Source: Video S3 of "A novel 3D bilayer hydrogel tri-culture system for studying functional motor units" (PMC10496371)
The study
The authors build a 14-day 3D culture meant to model the motor unit from three mouse cell lines: C2C12 myoblasts differentiated on a micro-molded gelatin hydrogel, IMS32 Schwann cells embedded in a Matrigel layer above, and MN1 motor neurons on top. They test its structure and physiology.

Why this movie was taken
It is part of the calcium imaging of the living tri-culture. Cells are loaded with the ratiometric calcium dye fura-2 AM, which enters all three cell types. Left panel: fluorescence with 340 nm excitation (grey). Right panel: pseudo-color of the 340/380 ratio, where red means higher calcium. A label marks the addition of acetylcholine (ACh, 10 µM, by bath perfusion). The cells are not labelled by type in the frames, and layers at other depths can be out of focus. Widefield, 20X objective, room temperature. The general protocol is 1 Hz imaging, 60 s baseline, 60 s ACh, 60 s washout; no clock or scale bar is seen in the frames checked, and playback speed is not stated.

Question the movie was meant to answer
Do cells in the culture move or change their calcium signal, before or after ACh is added, and where?

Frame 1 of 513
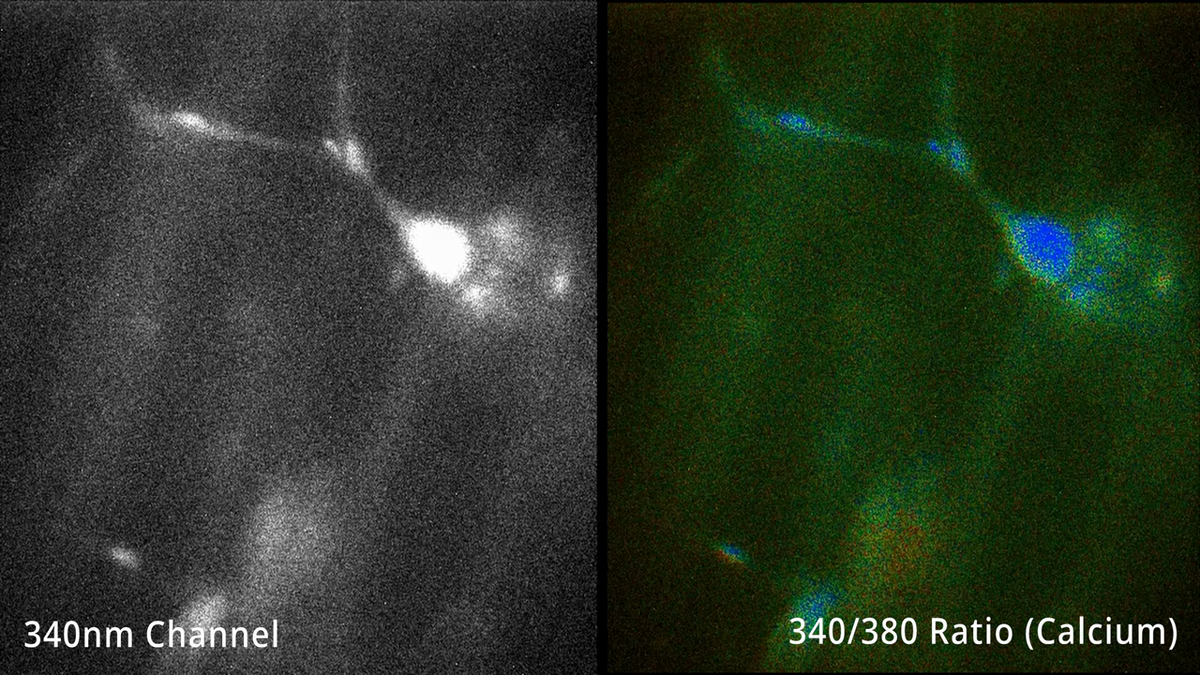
The culture rebuilds a motor unit in layers: myotubes fused from C2C12 myoblasts, Schwann cells in Matrigel above them, and motor neurons on top. In a working unit, the motor neuron releases ACh onto nicotinic receptors. The muscle membrane depolarises, the sarcoplasmic reticulum releases calcium, and the fibre shortens. Bath ACh bypasses nerve release, so it will test which cells can respond to the transmitter, not whether synapses work. Myotubes are the expected responders, although neurons and Schwann cells can also carry ACh receptors.

No ACh label is present, so this appears to be baseline. A rounded, strongly dye-loaded cell body joins a thin process that runs through two smaller swellings and branches, a neuron-like or Schwann-like form. Its low 340/380 ratio suggests low resting calcium; its 340 nm brightness mainly reflects dye load and thickness, and saturation there could distort the ratio. The faint, broad, roughly parallel bands behind it are probably myotubes below focus, also without an obvious high ratio. One blurred body and a small spindle-shaped cell near it include patches of higher ratio, perhaps from raised calcium, though weak signal makes this uncertain. A single frame cannot show whether anything is already twitching or oscillating.

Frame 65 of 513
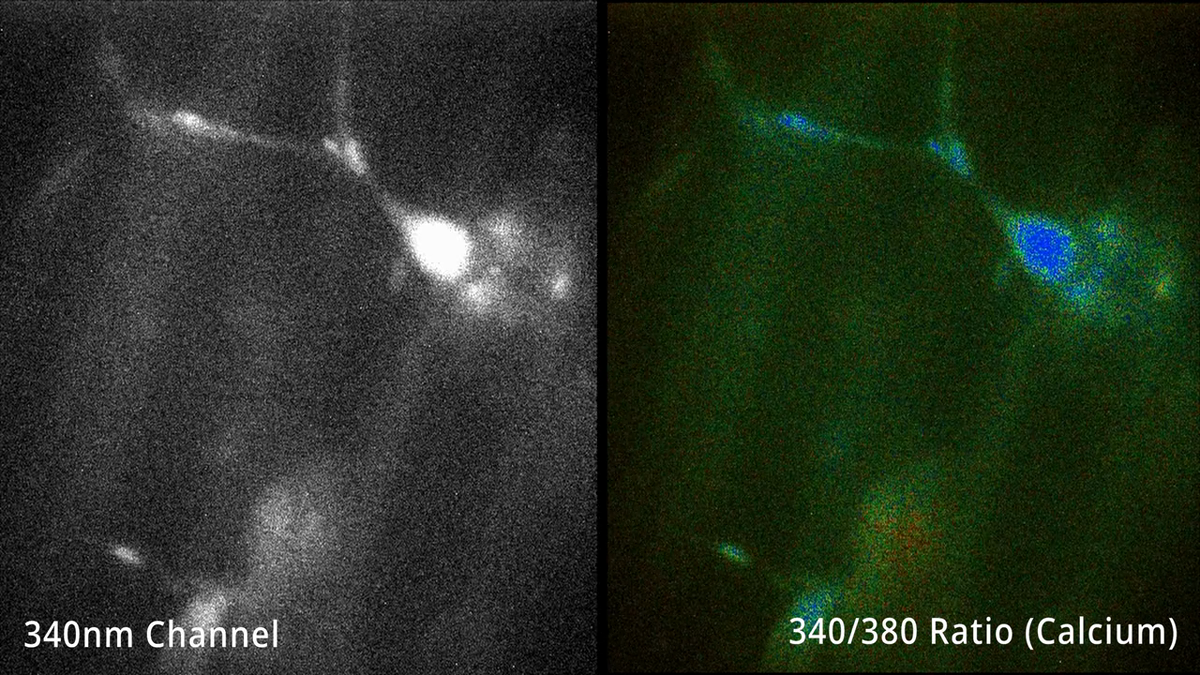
The myotubes are probably already twitching on their own, with no ACh label yet. In about a third of the imaged time points the large cell, the cluster beside it and the spindle-shaped cell jump together along the fibre direction and are back by the next image or two, while the far process swelling stays almost still. The jumps are tiny, about 4% of the large cell's width, but they are either present or absent rather than graded, and their unequal size across the field argues for muscle tugging the Matrigel rather than stage vibration.

When a jump falls between the 340 and 380 nm exposures, the large cell and the spindle-shaped cell gain a false high-ratio rim. In those same images the broad bands and the blurred body usually show a small whole-area ratio rise, as expected if each twitch carries a brief calcium transient in muscle. C2C12 myotubes are known to contract spontaneously (PMC6555731). The blurred body thus appears to work with the muscle layer, on top of a resting ratio that stays high. The large cell's core stays low, so it shows no matching burst if it is a neuron.

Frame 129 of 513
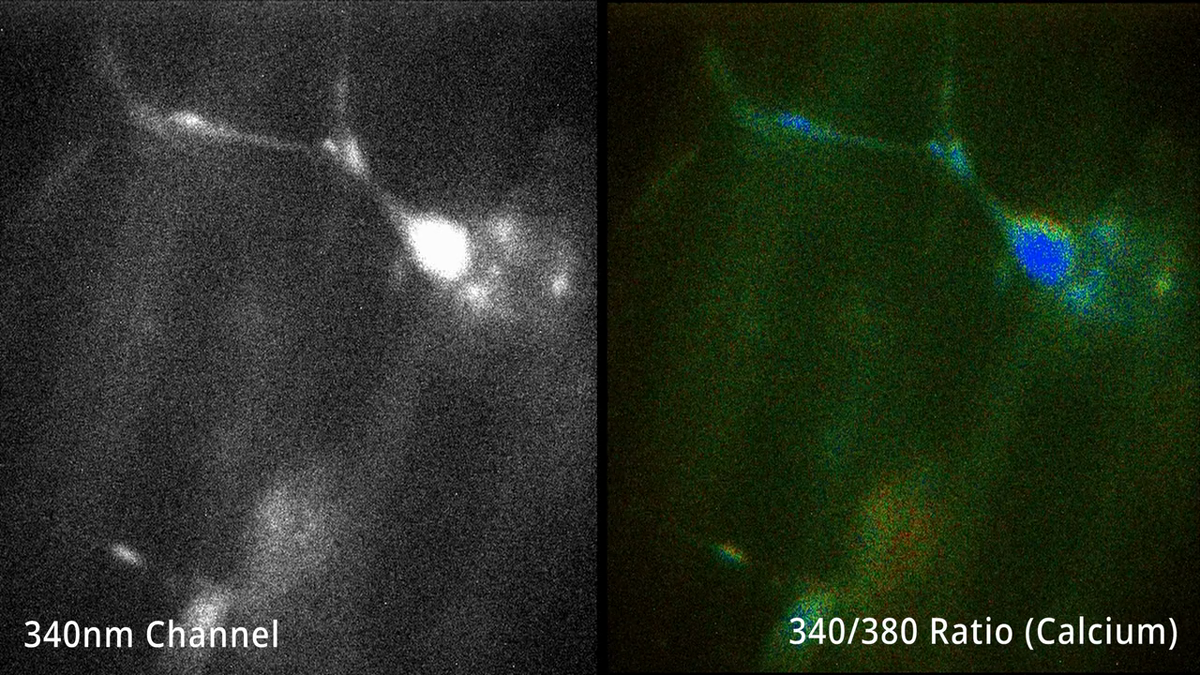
The myotubes keep twitching before ACh, at much the same strength. Short, reversible jumps of the large cell, its cluster and the spindle-shaped cell recur throughout this interval, again in roughly two of every five imaged time points, and the far process swelling still barely takes part. The high-ratio rims on the large cell and the spindle-shaped cell, such as those around the last frame, mark a twitch caught between the 340 and 380 nm exposures. Calcium entry beneath the membrane of two separate cells is a poorer explanation, because the rims come with the displacement and share its direction.

The muscle layer's own calcium signal is clearer in the bands beneath the far end of the process and in the blurred body, whose ratio rises slightly over a whole area in most rim images and falls back at once. Each transient is small and brief, so a single image barely shows it above noise. The twitch rate cannot be read, because the imaging is too slow to follow successive contractions. Perfusion pulses could jolt the gel, but would not by themselves raise the ratio selectively in these bands.

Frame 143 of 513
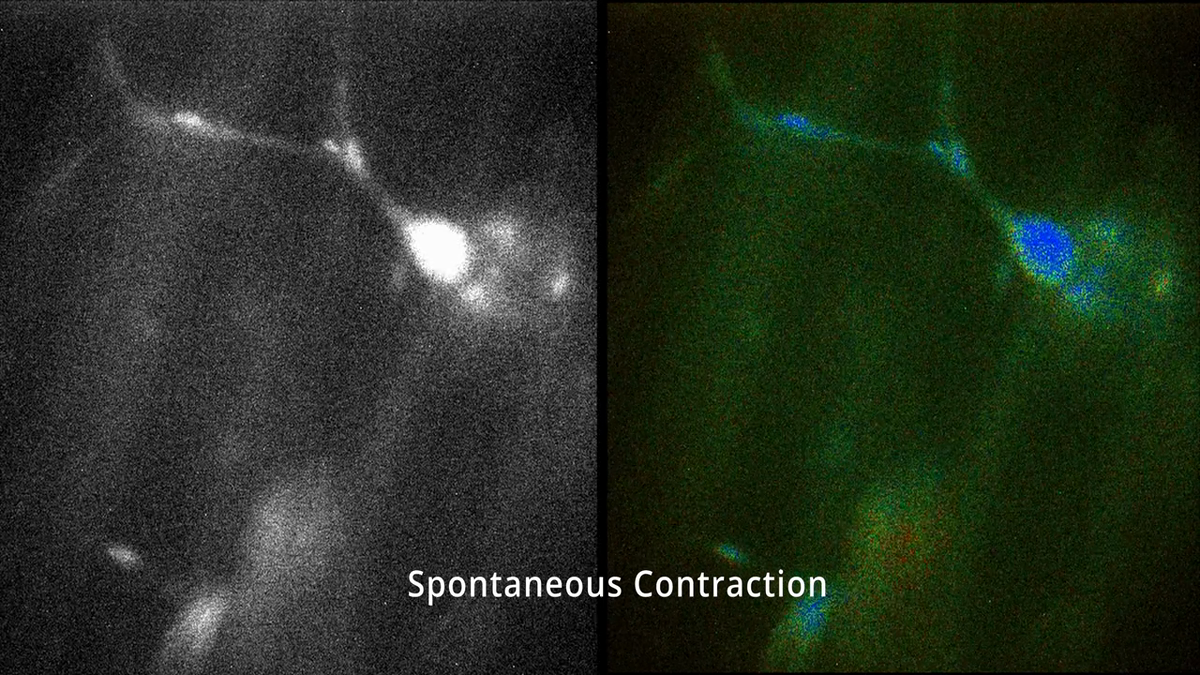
The myotubes twitch again before any ACh, and the authors now label this stretch "Spontaneous Contraction". The clearest twitch raises the high-ratio rim on the large cell and the matching edge on the spindle-shaped cell for one image, while the bands beneath the far end of the process and the blurred body show a faint ratio rise over their whole area. Another jump displaces the large cell in the 340 nm image alone. Both are undone at once, so the gel springs back between twitches. The label names an activity already present from the first frames rather than its onset.

Voltage-controlled release from the sarcoplasmic reticulum is the main source of such transients in C2C12 myotubes (PMC5593883), but that source is not tested here. Whether the myotubes fire by themselves or motor neurons drive them also cannot be told: the large cell's core and process stay low, giving no sign that it triggers the twitch.

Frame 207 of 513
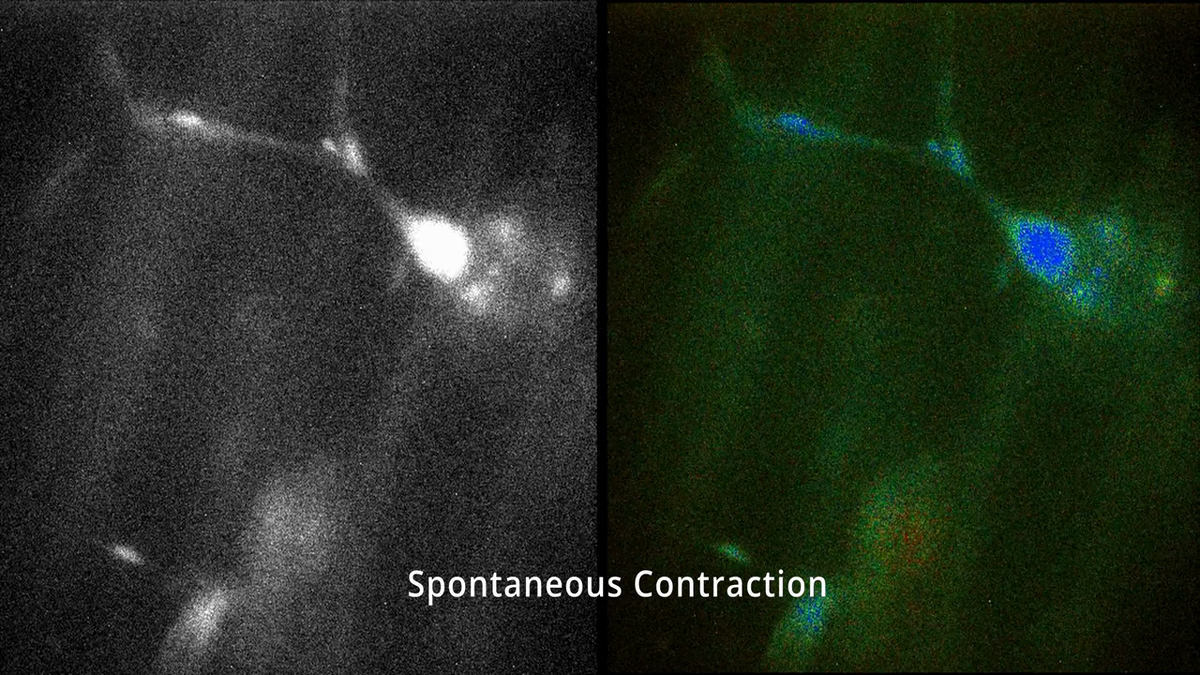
The myotubes go on twitching through this labelled contraction stretch. The large cell, its cluster and the spindle-shaped cell jump along the fibre direction and recoil in about a third of the imaged time points, and the blurred body, which sits among the muscle bands, is displaced more than the large cell. The process swellings hold nearly still. This fall-off with place fits short pulls from myotubes near the blurred body, spread elastically through the Matrigel.

High-ratio rims on the large cell and the spindle-shaped cell recur whenever a twitch falls between exposures. In those images the bands beneath the far end of the process and the blurred body again show a brief, small, whole-area ratio rise, so contraction and muscle calcium go together. The twitches keep a similar size, with no build-up. The large cell's core stays low throughout, so motor-neuron drive still has no visible support, although a brief spike could escape slow imaging and a saturated cell.

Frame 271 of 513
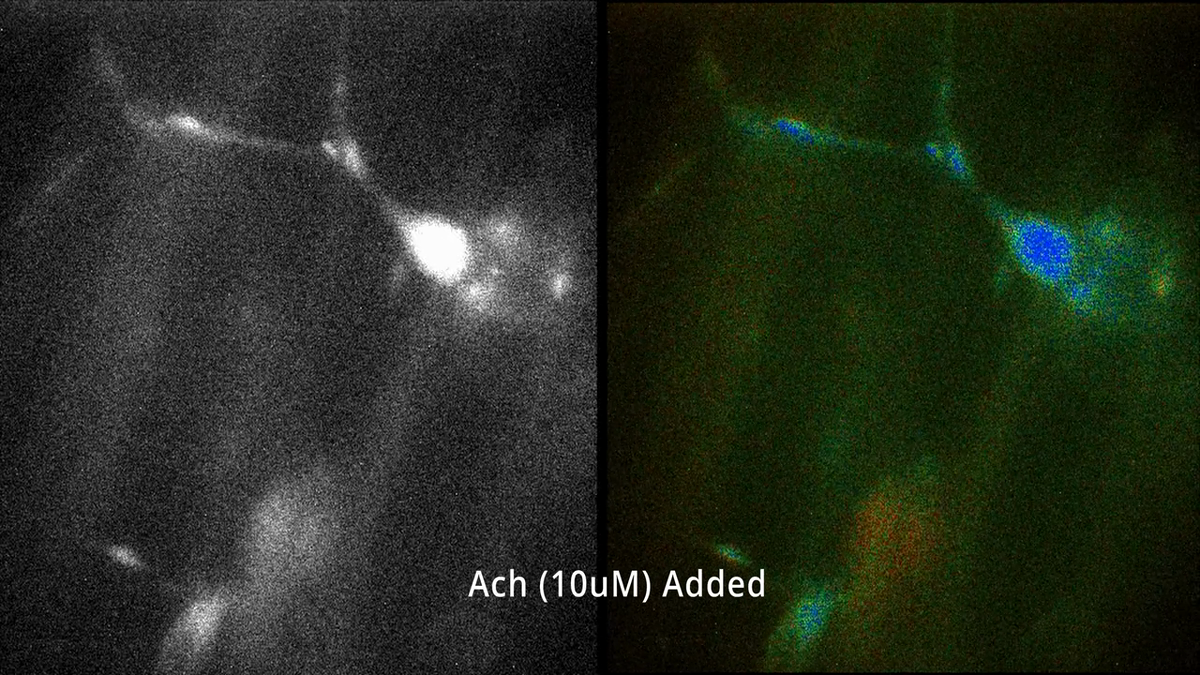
The myotubes pass from brief twitches into a held contraction before ACh is labelled. From about frame 219 the large cell, spindle-shaped cell and blurred body shift the way they do in a twitch but stay shifted, and separate jumps largely disappear. At the same moment the band beneath the far end of the process and the blurred body step up in ratio and hold it. Rapid firing that fuses twitches, as in a brief tetanus, would do this; a flow or focus change is a weaker rival, since the calcium-rich regions are the ones that rise.

The ACh label appears at frame 253. Within a few frames the held contraction lets go: the cells recoil and the band's ratio drops partway. From about frame 264 the band and blurred body climb again, steadily, with a small pull and recoil of the large and spindle-shaped cells. By the end the far process swelling begins to be dragged along the band beneath it. This second rise is probably the onset of the ACh response, delayed by the time ACh needs to arrive, although the label may not mark arrival exactly. The large cell's core stays low.

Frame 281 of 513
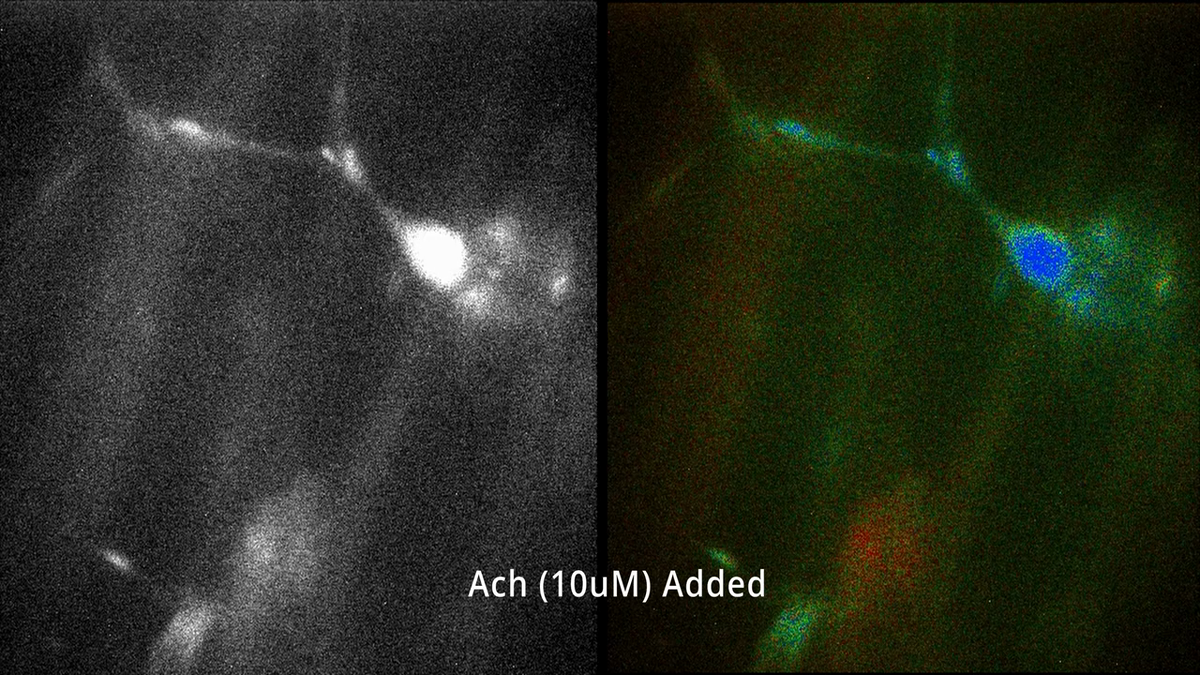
The myotubes now respond strongly: calcium climbs in the muscle layer and the tissue is pulled in sequence. The band beneath the far end of the long process gains most of its ratio rise in these frames, and the blurred body climbs with it. This fits nicotinic depolarisation followed by sarcoplasmic reticulum release, although neither step is imaged.

The far process swelling moves first. It jumps by nearly a fifth of the large cell's width along the band, and is already starting back while the rest of the field begins to move. From about frame 276 the spindle-shaped cell, lower cell, blurred body and finally the large cell are drawn along the fibre direction, the blurred body by about half the large cell's width. Staggered, unequal pulling fits separate myotubes activated one after another, perhaps as ACh spreads, and rules against whole-stage drift.

The large cell's core stays low, giving no sign of a response there. The lower cell, beside the blurred body, does rise modestly in ratio even when its movement is followed; this may be its own calcium or light from muscle beneath it.

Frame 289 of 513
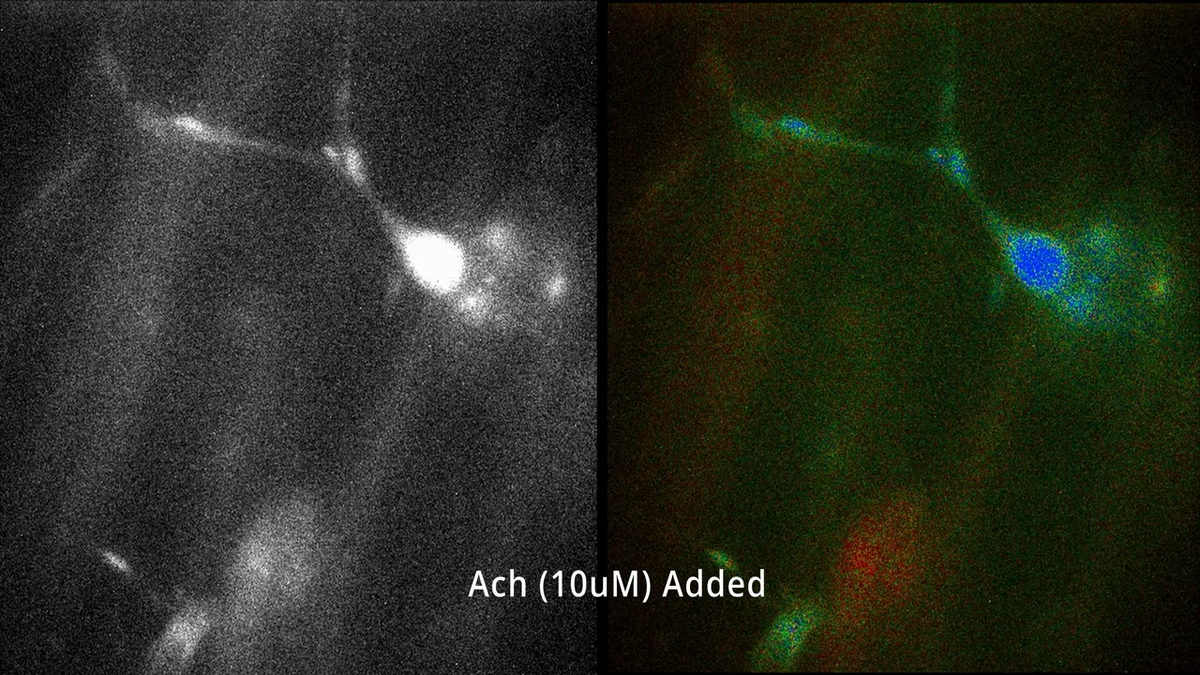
The myotubes hold high calcium and are still shortening. The band beneath the far end of the long process is close to its highest ratio, the blurred body continues to climb, and the fibre-like band running from the blurred body toward the large cell gains a modestly higher ratio, so that second band is probably another myotube joining in. A held signal suits bath ACh, which remains in contact with the receptors, more than a single twitch; no decline that would suggest desensitisation is seen yet.

The pull keeps growing. The blurred body slides a further quarter of the large cell's width along the fibres, away from that cell, and the large cell and its cluster follow by about half as much. The spindle-shaped cell has nearly stopped, while the far process swelling is already going back the other way. Opposite movements at the same moment need local forces, so myotubes contracting on different schedules fit better than drift. The blurred body probably belongs to the muscle layer or sits on it, since it shares both the twitches and this response. The large cell's core stays low.

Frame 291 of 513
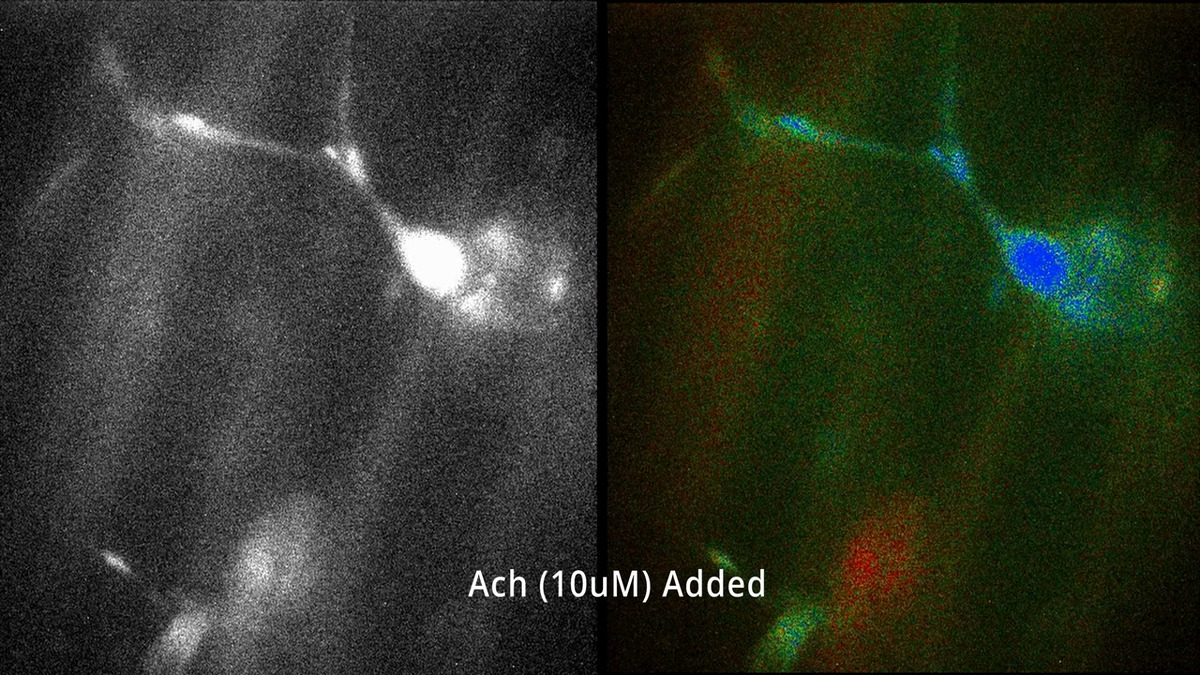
The probable myotubes hold their ACh response in a plateau over these few frames: the band beneath the far end of the long process and the blurred body keep their raised ratio, with little further displacement of the blurred body, lower cell or large cell. Sustained calcium could keep the myotubes contracted, but this interval is too short to separate a held contraction from a pause.

At its end the whole field, including places with few cells, brightens in one step at 340 nm by roughly 10 to 20%. No cell process could do this everywhere at once, so it is a change of illumination or exposure, and the brighter bands do not show a stronger muscle response. The low-ratio structures, such as the process swelling nearest the large cell and the cluster, shift further toward low ratio at the same step. That shift cannot be read as a calcium fall, and small ratio differences across this moment should be treated with caution.

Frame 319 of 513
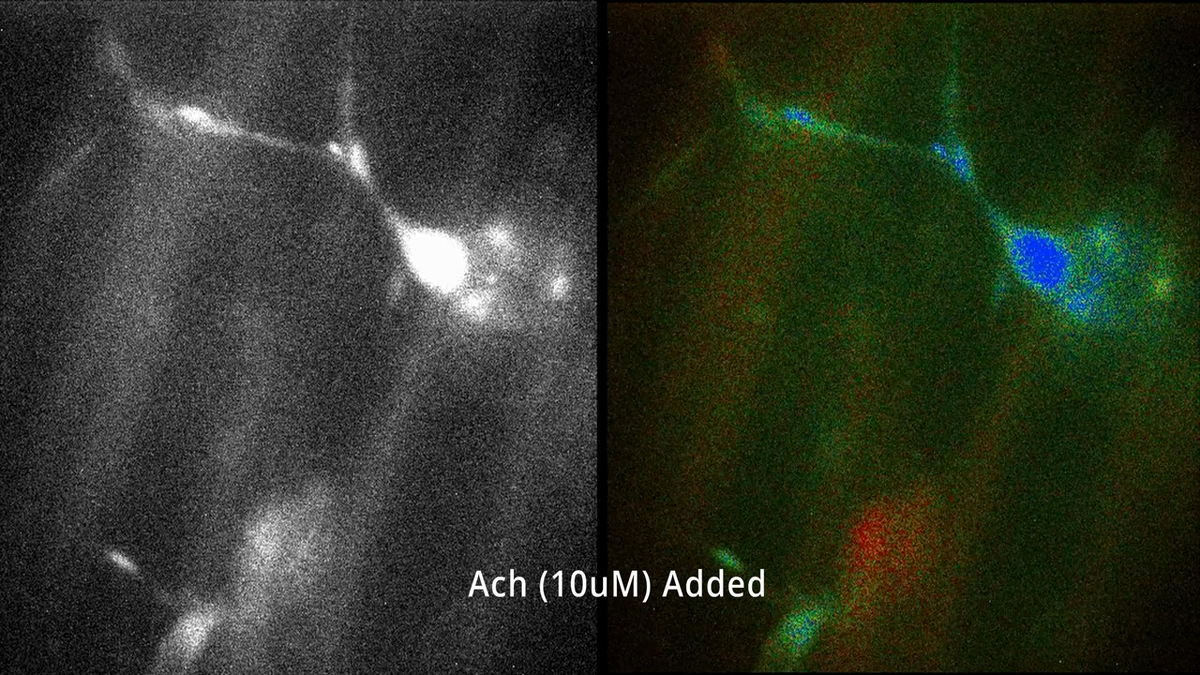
The myotubes reach the peak of their ACh response and then begin to relax, although the label is still present. Around frames 293–303 the displaced cells are furthest out: the blurred body has moved nearly the width of the large cell, the lower cell about half that and the large cell about a third. The band beneath the far end of the process then gives up about a fifth of its rise, while the fibre-like band and the blurred body peak later, near frames 300–319. The myotubes therefore seem to run through the response out of step.

By the end the blurred body has recoiled about halfway toward the large cell, and the lower and large cells about a third of the way. The far process swelling instead passes its resting place and is drawn to the other side, which suggests a neighbour still pulling after the myotube beneath it slackened; this is a guess. Calcium pumping back into the sarcoplasmic reticulum would lower the signal. Receptor desensitisation, in which current falls although ACh is still bound (PMC8366537), or ACh breakdown could reduce the drive, but neither is tested. The large cell's core stays low.

